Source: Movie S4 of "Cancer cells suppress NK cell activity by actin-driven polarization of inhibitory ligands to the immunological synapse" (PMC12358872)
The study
The authors co-culture human breast cancer cells with natural killer (NK) cells, which are cytotoxic lymphocytes, and examine the actin cytoskeleton of the cancer cell at the contact between the two cells (the immunological synapse) and how it relates to NK cell activity.

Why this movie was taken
It is one of a set of live recordings of single target cells meeting primary NK cells from healthy human donors. Targets are MDA-MB-231 cells expressing Emerald-LifeAct, an F-actin reporter (green). NK cells are labelled with CMRA (red). The medium contains SYTOX Blue (cyan), a dead-cell stain. NK cells were added at the start of recording, at 37 °C, on a confocal microscope. Left panel: merged colours, apparently over a transmitted-light image. Right panel: the F-actin signal alone in pseudocolour; no colour key is shown. No drug treatment is mentioned. No clock or scale bar is visible in the frames checked, and the frame interval is not stated. The main text numbers these movies slightly differently from the captions; this file follows the captions.

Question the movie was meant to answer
How do the target cell's F-actin and its overall condition behave over time around contact with an NK cell?

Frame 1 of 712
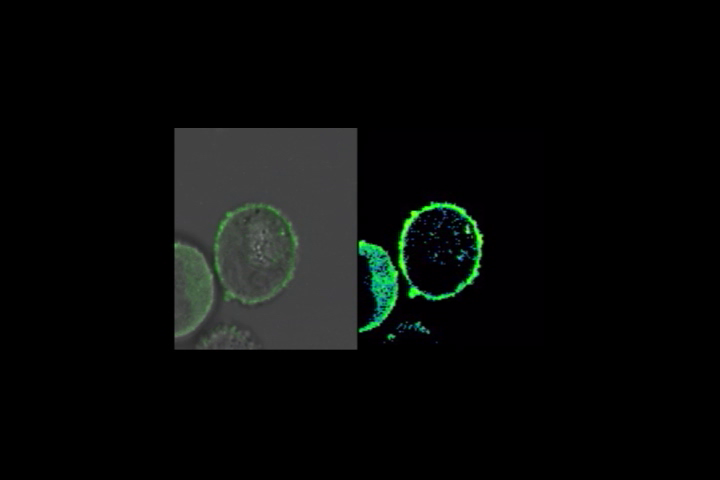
The central breast cancer cell is intact and not yet engaged: no CMRA-labelled NK cell is in view, and no SYTOX Blue marks its interior, so its plasma membrane is still excluding the dye. It is rounded, as a recently plated or weakly attached cell would be, and LifeAct concentrates in a thin, nearly continuous shell under the membrane. This is the actin cortex, the contractile meshwork that sets surface tension and shape. Small knobs and short projections stud it, probably microvilli or little blebs, and the few specks inside may be actin on vesicles. The cortex has patches of uneven density, but without an NK cell these can only be its baseline variation. The neighbouring cancer cell has more diffuse reporter in its cytoplasm around a dark region, probably the nucleus; LifeAct also exists unbound, so this need not mean more filaments.

An NK cell normally scans a target with activating and inhibitory receptors, adheres through integrins such as LFA-1, then polarises its lytic granules and releases perforin and granzymes into the synapse. Perforin pores let granzymes enter and trigger death. The experiment asks what the target's own actin does at that contact, and whether the target stays intact or admits SYTOX.

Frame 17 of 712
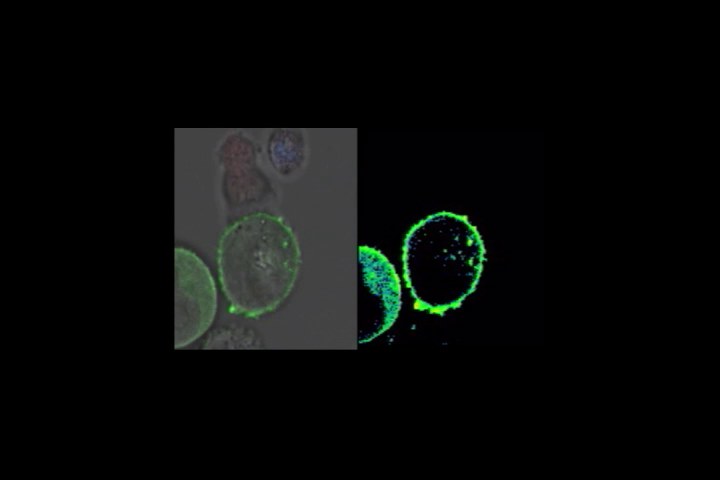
A live NK cell has reached the central cancer cell and is probably starting to adhere. It was first seen a short distance away, with little CMRA signal, probably because it lay out of the focal plane. It is now CMRA-labelled and elongated, with a broad, thin front that appears to meet the target's near edge. This shape fits a crawling lymphocyte pushing out an actin-driven lamella; the front looks poor in CMRA, probably because it holds little cytoplasm.

The target has not visibly built up F-actin at this contact. Its cortex there is thin and even, while LifeAct has strengthened at the opposite pole, around the knob present before the NK cell came. That looks more like local cortical remodelling than a synapse response, though a focus change could contribute. The target still excludes SYTOX Blue, so no lasting membrane breach is evident. The small SYTOX-positive cell beside the NK cell was already stained on arrival; it is probably a dead lymphocyte.

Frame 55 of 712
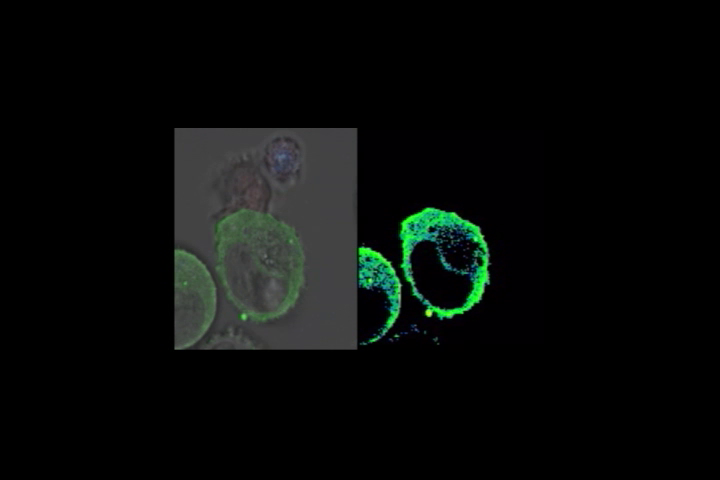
The target cell has abruptly changed state where the NK cell engages it, and it has begun to swell. The NK cell pulled in its elongated body, became compact and ruffled, and settled against the target, as lymphocytes do when they stop crawling and commit to a contact. The target's thin cortex still held while small spikes rose beside that contact. Then, within a single image step, the contact side bulged toward the NK cell and its sharp LifeAct rim dissolved into diffuse signal; the bulge next filled and brightened. The cell's cross-section grew by about 13%, and its NK-facing half gained about 40% more LifeAct while the far half kept its average.

LifeAct now also spreads through the cytoplasm around a dark space, probably the nucleus, while the actin-rich patch at the far pole has shrunk to a bead. This sequence suggests local cortical failure, cytoplasm pushing outward and partial actin rebuilding, perhaps after perforin let in calcium and water. Synaptic actin assembly or the cell tilting could contribute; the neighbour's steadiness argues against a simple focus shift. SYTOX Blue remains excluded, so lasting permeabilisation is not evident.

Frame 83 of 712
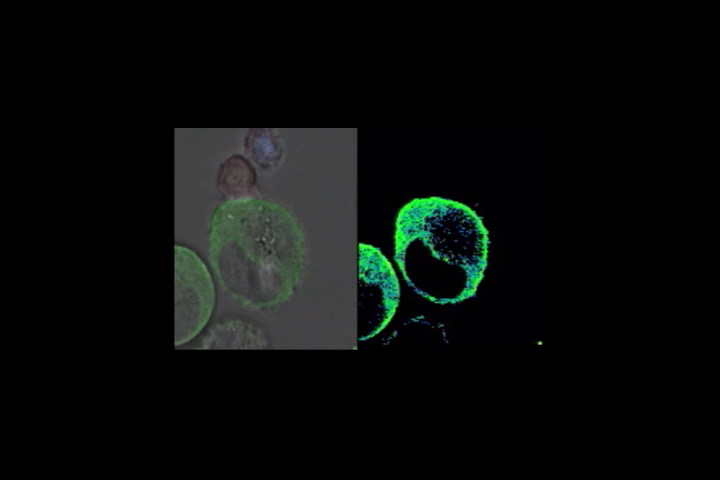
The NK cell stays attached but narrows its hold, while the cancer cell swells further under a reorganising cortex. The NK cell has drawn in its ruffles, rounded up and smoothed, leaving a narrow foot on the target. The target's cross-section is now about a fifth larger than before the contact, which could reflect water entering through transient perforin pores, or the cell simply being pulled or flattened into the plane. It briefly rose into a small LifeAct-rich peak under the NK cell's foot, probably membrane pulled by adhesions, then relaxed into a smooth dome. LifeAct is strong across this dome and its flank rather than focused at the contact, so a dedicated synaptic actin build-up is not clear; the far pole has lost its bead and thinned.

Inside, granules have gathered beside the dark, probable nucleus, which is now more deeply indented. This reporter-poor zone is probably packed with organelles, perhaps Golgi and lysosomes, though a tilting cell could also expose it.

SYTOX Blue is still excluded. The continuous rim shows that the cortex has been rebuilt since its local loss, so any early damage was at least partly repaired.

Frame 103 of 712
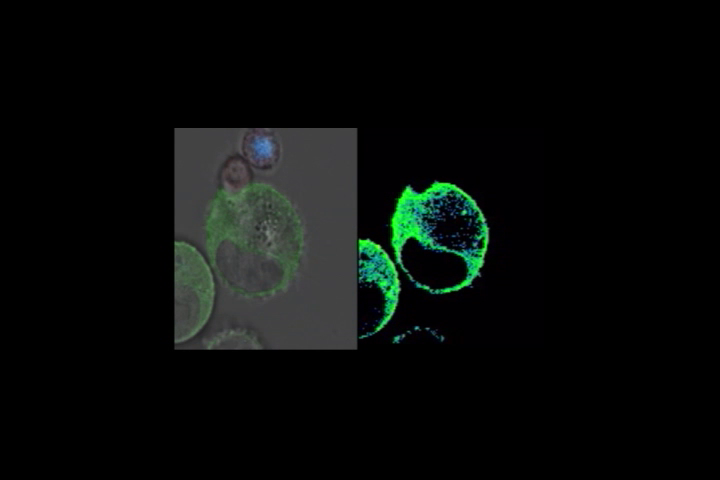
The cancer cell is remodelling around the NK cell: what was a smooth dome under a narrow foot has become a cup. A shallow dent with a small lip formed first, then deepened into a notch as the target rose into a pointed LifeAct-rich ridge on one side and a rounded shoulder on the other. The NK cell, compact and round, now sits in this notch. It may be pushing in, or the target's adhesive membrane may be climbing up its sides; both could act together.

LifeAct has become denser from the notch along the adjoining flank to the probable nucleus, while the far cortex stays thin. This strengthens the case for actin biased toward the synapse, which I had called unclear, but the signal is broad, and crowded cytoplasm or a focus shift could contribute.

The target still excludes SYTOX Blue and keeps its rim, so it has not been lastingly permeabilised. The dead neighbour beside the NK cell stains more strongly, showing that the dye can report membrane loss here.

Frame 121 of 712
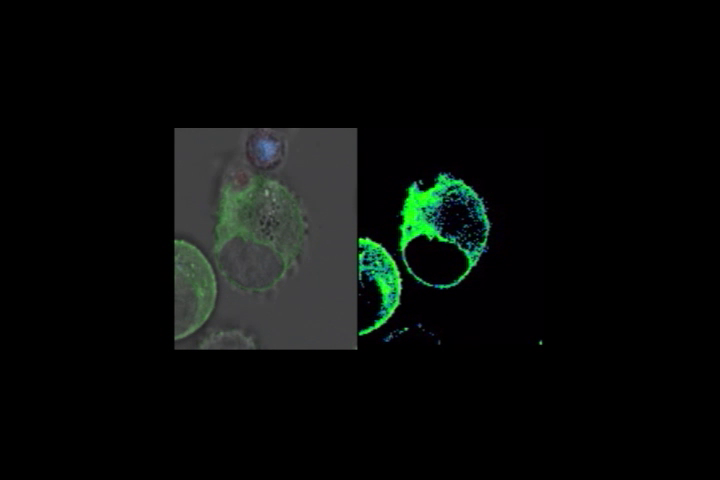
The cancer cell is concentrating its F-actin more clearly on the NK-cell side. LifeAct first held along the flank while the ridge beside the NK cell frayed into a thin process. It then became a dense wedge from the notch to the probable nucleus, as the opposite cortex grew thinner and patchier; the NK-facing half now averages about 2.3 times the LifeAct of the far half. That suggests redistribution or new assembly toward the contact, perhaps driven by adhesion signalling through Rho-family GTPases, and supports synapse-biased actin more strongly than before. The wedge is still much wider than the contact, and the neighbour's LifeAct pattern also shifted, so a focus change may add to it.

The flank has drawn inward and the probable nucleus has lost its deep indentation, perhaps because cortical tension is being redistributed. The NK cell's CMRA-labelled body has dwindled to a small spot within a paler outline; it is probably spreading or moving out of plane rather than dying, since it takes up no SYTOX. The target's nucleus shows a SYTOX trace at the very edge of detection, absent from the neighbour's nucleus, so a slight leak may be starting, but killing is not yet evident.

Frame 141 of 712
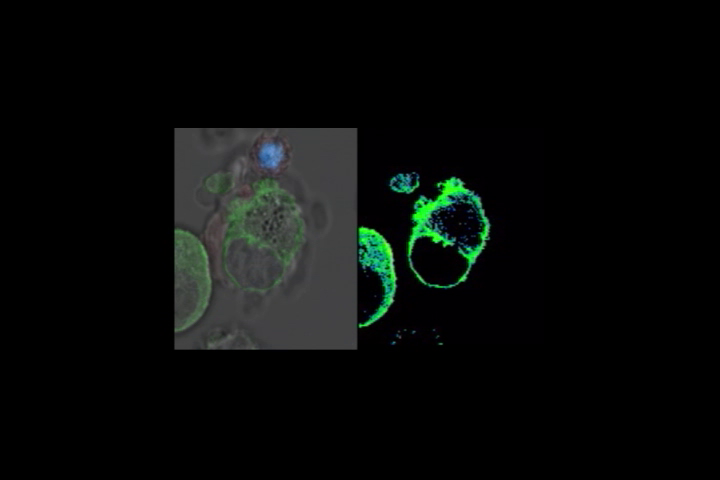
The cancer cell is now blebbing and may be shedding a piece of itself beside the NK cell, a sign of serious injury. Its ridge first stretched into a long LifeAct-rich arm with a swollen, reporter-poor tip. The arm then vanished, leaving a separate rounded body with a LifeAct rim and small blebs on the shortened stump. The arm may have pinched off, though a thin bridge could lie out of plane. Pale bubbles also appear around the target, probably blebs where membrane has come off the cortex.

The target has narrowed, losing about a fifth of its swollen cross-section, its vacuoles stand out more, and the dense actin wedge has shrunk to thicker cortex around the notch and shoulders, so the synapse bias was not stable. Granzyme- and caspase-driven contraction could explain this; shedding of perforin-damaged membrane or NK-cell pulling are alternatives.

The nucleus carries only a trace of SYTOX Blue, just above background, so blebbing begins while the membrane still keeps out most of the dye. A CMRA-labelled body now lies along the flank facing the neighbour, either a second NK cell or an extension of the first, whose small CMRA spot remains in the notch.

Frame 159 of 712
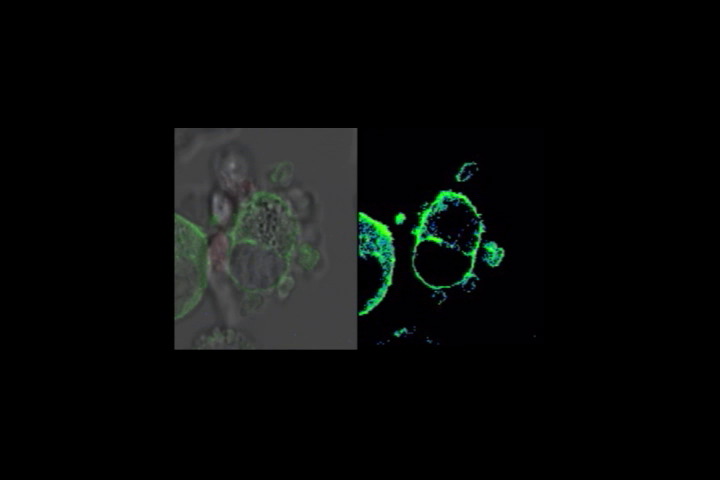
The cancer cell is shrinking and fragmenting at its surface, its nucleus has begun to take up dye, and the injury now extends well beyond the NK-cell contact. Its ridges and thick shoulders beside the NK cell have gone, leaving a smaller, smoother oval with a thin cortex. LifeAct remains only modestly stronger on the NK-cell flank and along the edge of the probable nucleus, so the synapse-biased actin has largely dissolved. Blebs carrying LifeAct, some apparently detached, now surround the flank away from the neighbour and the nuclear end, which strengthens the case for shedding. Apoptotic contraction, with ROCK-driven myosin squeezing the cortex, would fit, but loss of perforin-damaged membrane could look similar.

The CMRA-labelled body briefly stretched along the flank, then shortened between target and neighbour, whose facing edge also changed shape. This could be one extended NK cell or two overlapping ones.

The target's nucleus now carries a faint SYTOX Blue tint that its cytoplasm and the neighbour's nucleus lack, suggesting slight dye entry. The dead cell's signal faded over the same period, probably because it left the focal plane, so a general brightening of the dye does not explain the tint.

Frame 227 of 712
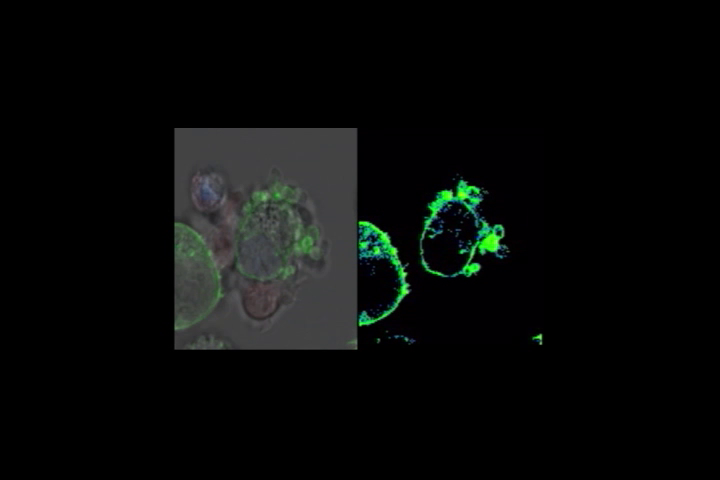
The cancer cell is slowly admitting dye while its actin breaks down inside and LifeAct becomes concentrated in blebs. A chain of blebs grew from the pole away from the nucleus, then shortened into a dense cluster, and the far-flank blebs brightened and filled. Meanwhile the actin band bordering the probable nucleus fragmented and nearly vanished. Contractile cortex squeezing cytoplasm into blebs, with actin reassembling there, could explain this; late-stage apoptosis fits, though damage repair by shedding remains possible. Early in this stretch a short LifeAct-rimmed process also bridged the gap to the neighbour, perhaps a bleb caught between them, and then disappeared.

A CMRA-labelled NK cell crawled between the two cancer cells, spread against the target's nuclear end and then rounded up there. The target's cortex there became thin and gapped, then partly regained continuity, so this contact shows no actin build-up. CMRA persists along the flank, either a trailing tail or a second NK cell.

The SYTOX tint is confined largely to the target's nucleus and has strengthened steadily, by more than half since frame 159, while the neighbour stayed at background. It is still far weaker than the dead cell, now back in focus, so the membrane is leaking slowly rather than freely open.

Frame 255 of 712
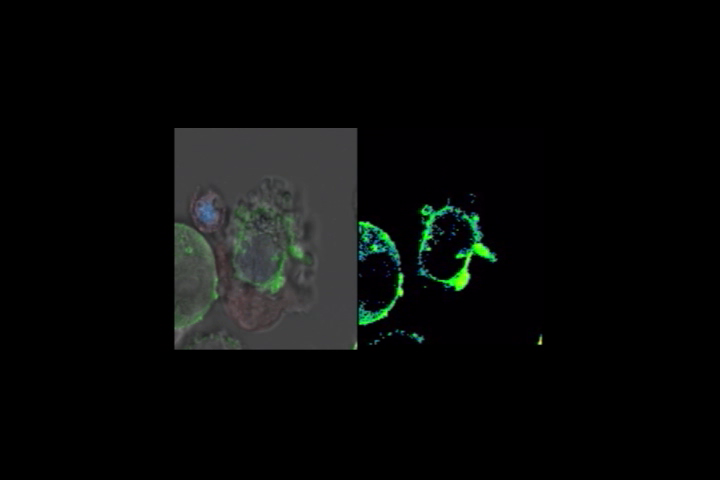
The NK cell is widening its grip on the injured cancer cell, and the target's F-actin is now concentrating beside that contact. The NK cell changed from a compact ball to a broad, flattened body moulded around the target's nuclear end, probably through integrin adhesion and its own actin-driven spreading. At the edge of this contact, a small hollow bleb filled with LifeAct, then broadened into a dense wedge joined to the cortex. This changes my reading of no build-up here, although bleb retraction, in which actin and myosin reassemble under the membrane, could explain it as well as a synapse response.

Elsewhere the far-pole blebs lost most of their LifeAct while pale blebs persisted, and the cortex facing the neighbour became patchy. Actin loss or bleb detachment could explain this, but the neighbour's rim also faded, suggesting some focus change.

The target's nuclear SYTOX tint keeps strengthening, by about a quarter in this stretch, though it remains far below the dead cell's signal. Dye entry is therefore slow and progressive, as expected when an apoptotic membrane is failing gradually rather than being lysed at once.

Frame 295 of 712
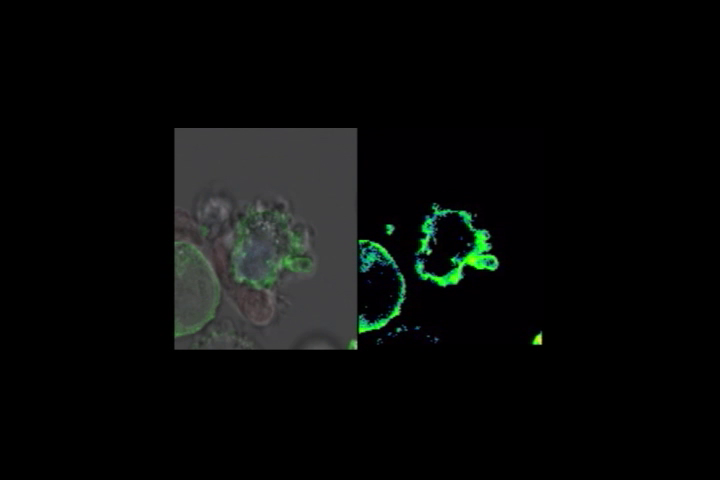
The NK cell is loosening its broad grip while the cancer cell keeps remodelling its cortex, so the actin response is spreading rather than staying focused at the contact. The NK cell first stretched and curved around the target's nuclear end, then narrowed to a rounded lobe pointing away, as a lymphocyte might when it begins to detach or crawl on. CMRA remains along the flank, and more CMRA-labelled material has appeared beside the neighbour, possibly another NK cell.

The dense LifeAct wedge flattened into a thick band along the nuclear end, and the rest of the cortex thickened and became scalloped. On the flank away from the neighbour, a new finger-like bleb has a LifeAct rim, suggesting cortex rebuilding under its membrane. This favours continuing bleb turnover over a stable synaptic structure. A small LifeAct-bearing body near the dead cell is probably a shed bleb.

The target's nuclear SYTOX tint has risen by almost half since frame 255, even though the dead cell defocused and lost its signal and the neighbour stayed unstained. Dye is therefore still entering the target itself, and its membrane is now measurably permeable.

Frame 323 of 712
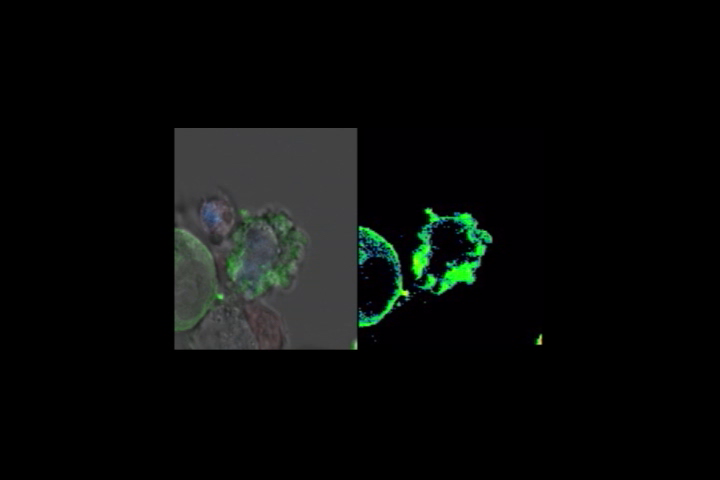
The NK cell appears to be letting go of the injured cancer cell, whose F-actin stays dense in blebs and cortical patches as dye entry quickens. The NK cell first spread again as a broad, ruffled sheet around the nuclear end, so my "loosening" was premature. It then narrowed, with trailing spikes that may be retraction fibres, and moved away beside a granular cell. CMRA along the flank has faded, though some contact may persist out of plane.

The finger-like bleb shortened and filled into a dense LifeAct clump, consistent with actin reassembly and myosin-driven retraction. Actin also thickened on the neighbour-facing flank, leaving thin gaps at the nuclear end. A focus change probably contributed, since the neighbour's nucleus became distinct, but the flank kept brightening afterward. Actin persisting after the NK cell withdraws suggests injury-driven remodelling rather than a contact-dependent structure.

The dead cell is back in focus and carries CMRA, so it is probably a dead NK cell. The target's SYTOX tint is still weaker than this cell's, but it jumped by about a third after frame 315, so the membrane is now admitting dye faster. A small LifeAct-rich tip grew on the neighbour's edge, perhaps a protrusion or captured debris.

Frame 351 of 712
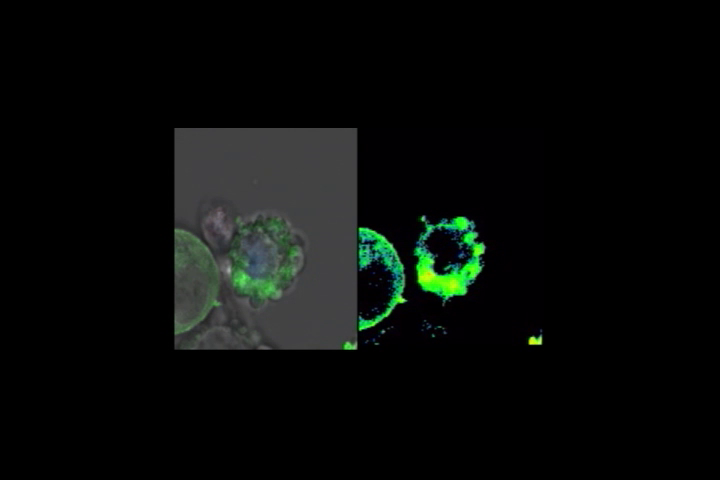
The injured cancer cell is contracting and gathering its F-actin into one thick crescent at the nuclear end, where the NK cell had been attached, while dye floods into its nucleus fastest. The two LifeAct patches there spread toward each other, closed the gap and then brightened as the cell became smaller and rounder; the nuclear-end half gained about 70% in LifeAct, the other half about 20%. The NK cell stretched out, its thin CMRA-labelled rear still reaching between the two cancer cells, then left view, so its tail had kept hold longer than its body. Because the crescent strengthened most as the NK cell left, it looks more like actomyosin contraction after injury than an active synapse, though lasting signals from that contact could contribute.

Pale blebs with little LifeAct swell outside the crescent and on the far flank, fitting continued cortical squeezing. The probable nucleus has become rounder and more compact, and its SYTOX signal has risen by about half. Chromatin condensation would concentrate the dye, but the signal summed over the cell also grew, so more dye has entered: this is progressive permeabilisation. The dead NK cell's fading is probably only defocus.

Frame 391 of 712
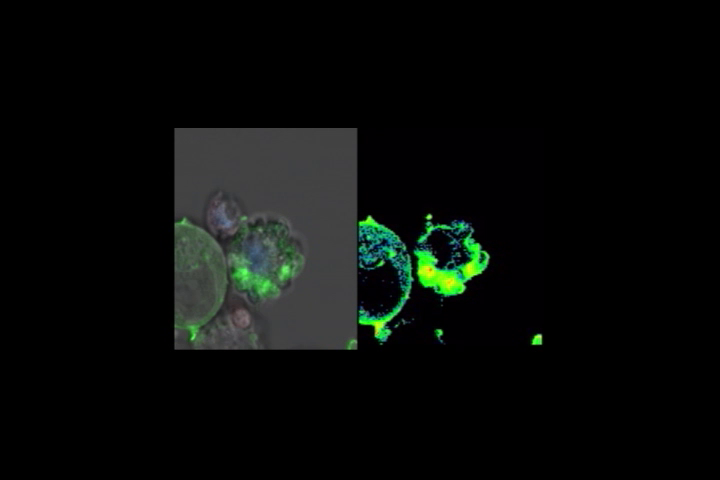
The injured cancer cell is polarising its F-actin still further without an obvious NK cell on it. Its nuclear-end crescent has resolved into brighter, lobed masses, while the far-pole blebs steadily lost LifeAct and the cortex there became sparse. A hollow bleb with a LifeAct rim has swelled beside the densest lobe on the outer flank, as happens when pressure lifts membrane and cortex reassembles beneath it. Ongoing contraction therefore fits better than a fixed synaptic structure.

A CMRA-labelled NK cell, either the earlier one returning or another, entered broadly spread near the granular cell, then drew itself into a compact ball below the target. The neighbouring cancer cell meanwhile moved closer to the target and raised a LifeAct-rich process at its lower edge, near that NK cell. NK contact or pulling may have caused this, but a direct link is not visible.

The target's SYTOX signal kept rising, though much more slowly than before, and in the latest image it matches or exceeds that of the dead NK cell, which is only partly in focus. The target is therefore permeabilised, with most of the dye held in a compact nucleus.

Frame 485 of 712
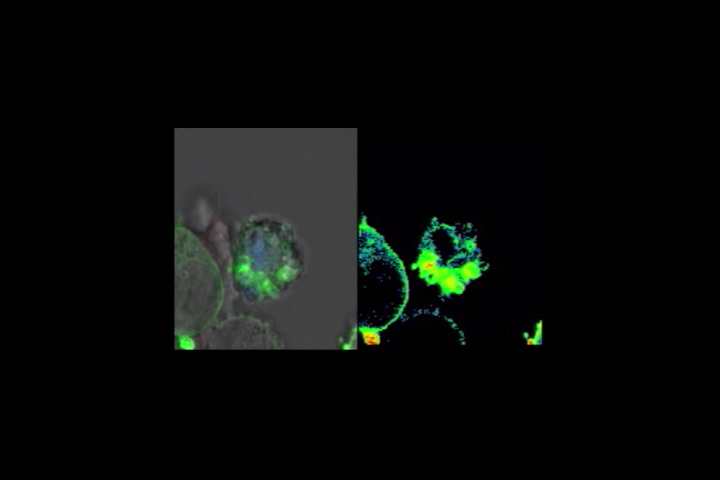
The injured cancer cell's actin has largely stalled while its nucleus goes on filling with dye, and the neighbouring cancer cell has become the more active one. The target's lobed actin crescent held its place and its total LifeAct throughout. Its LifeAct-rimmed outer bleb gradually shrank and merged into the adjoining lobe, as expected when rebuilt cortex pulls a bleb back. No new large bleb replaced it, so contraction may be running down.

The NK cell wedged between the cancer cells, faded from view, then a CMRA-labelled body reappeared stretched along the gap, probably the same cell crawling through. The target's crescent did not shift toward it, which again argues against a contact-driven structure.

The neighbour raised a hollow LifeAct-rich bleb at its upper edge that soon collapsed, while its lower process condensed into a dense knob near CMRA-labelled material. This could be an actin response to NK contact, but free blebbing is possible. The granular cell has a faint LifeAct rim, so it is probably a weakly expressing cancer cell.

The target's SYTOX signal rose by about a quarter at its peak and by half in total, and a second stained patch appeared beside the crescent, probably nuclear material breaking away. The neighbour stayed unstained, so the dye is marking a dying target.

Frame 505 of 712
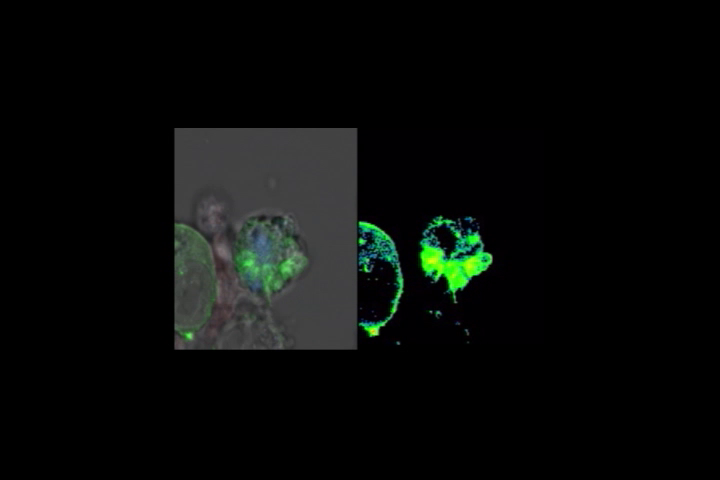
The injured cancer cell is still remodelling its cortex, so my suggestion that contraction was running down was premature. A small LifeAct-rimmed bleb has swelled on its outer flank. The middle lobe of the actin crescent, stable at first, then narrowed to a point and ended in a thin thread toward the weakly expressing cell, whose ragged upper edge now nearly reaches it. This thread could be an adhesive tether under tension or a retraction fibre; NK-cell pulling is possible but not visible.

The NK cell remains stretched along the gap, after briefly extending a fine process from its upper end. As it lay there, the neighbour raised a LifeAct-rich peak on its facing edge, then flattened it into thicker cortex; its lower knob also shrank. These may be passing responses to adhesion or pulling, but free membrane ruffling remains possible.

The target's SYTOX tint persists without a clear rise. A smaller tinted patch near the crescent could be a nuclear fragment, though it was already present.

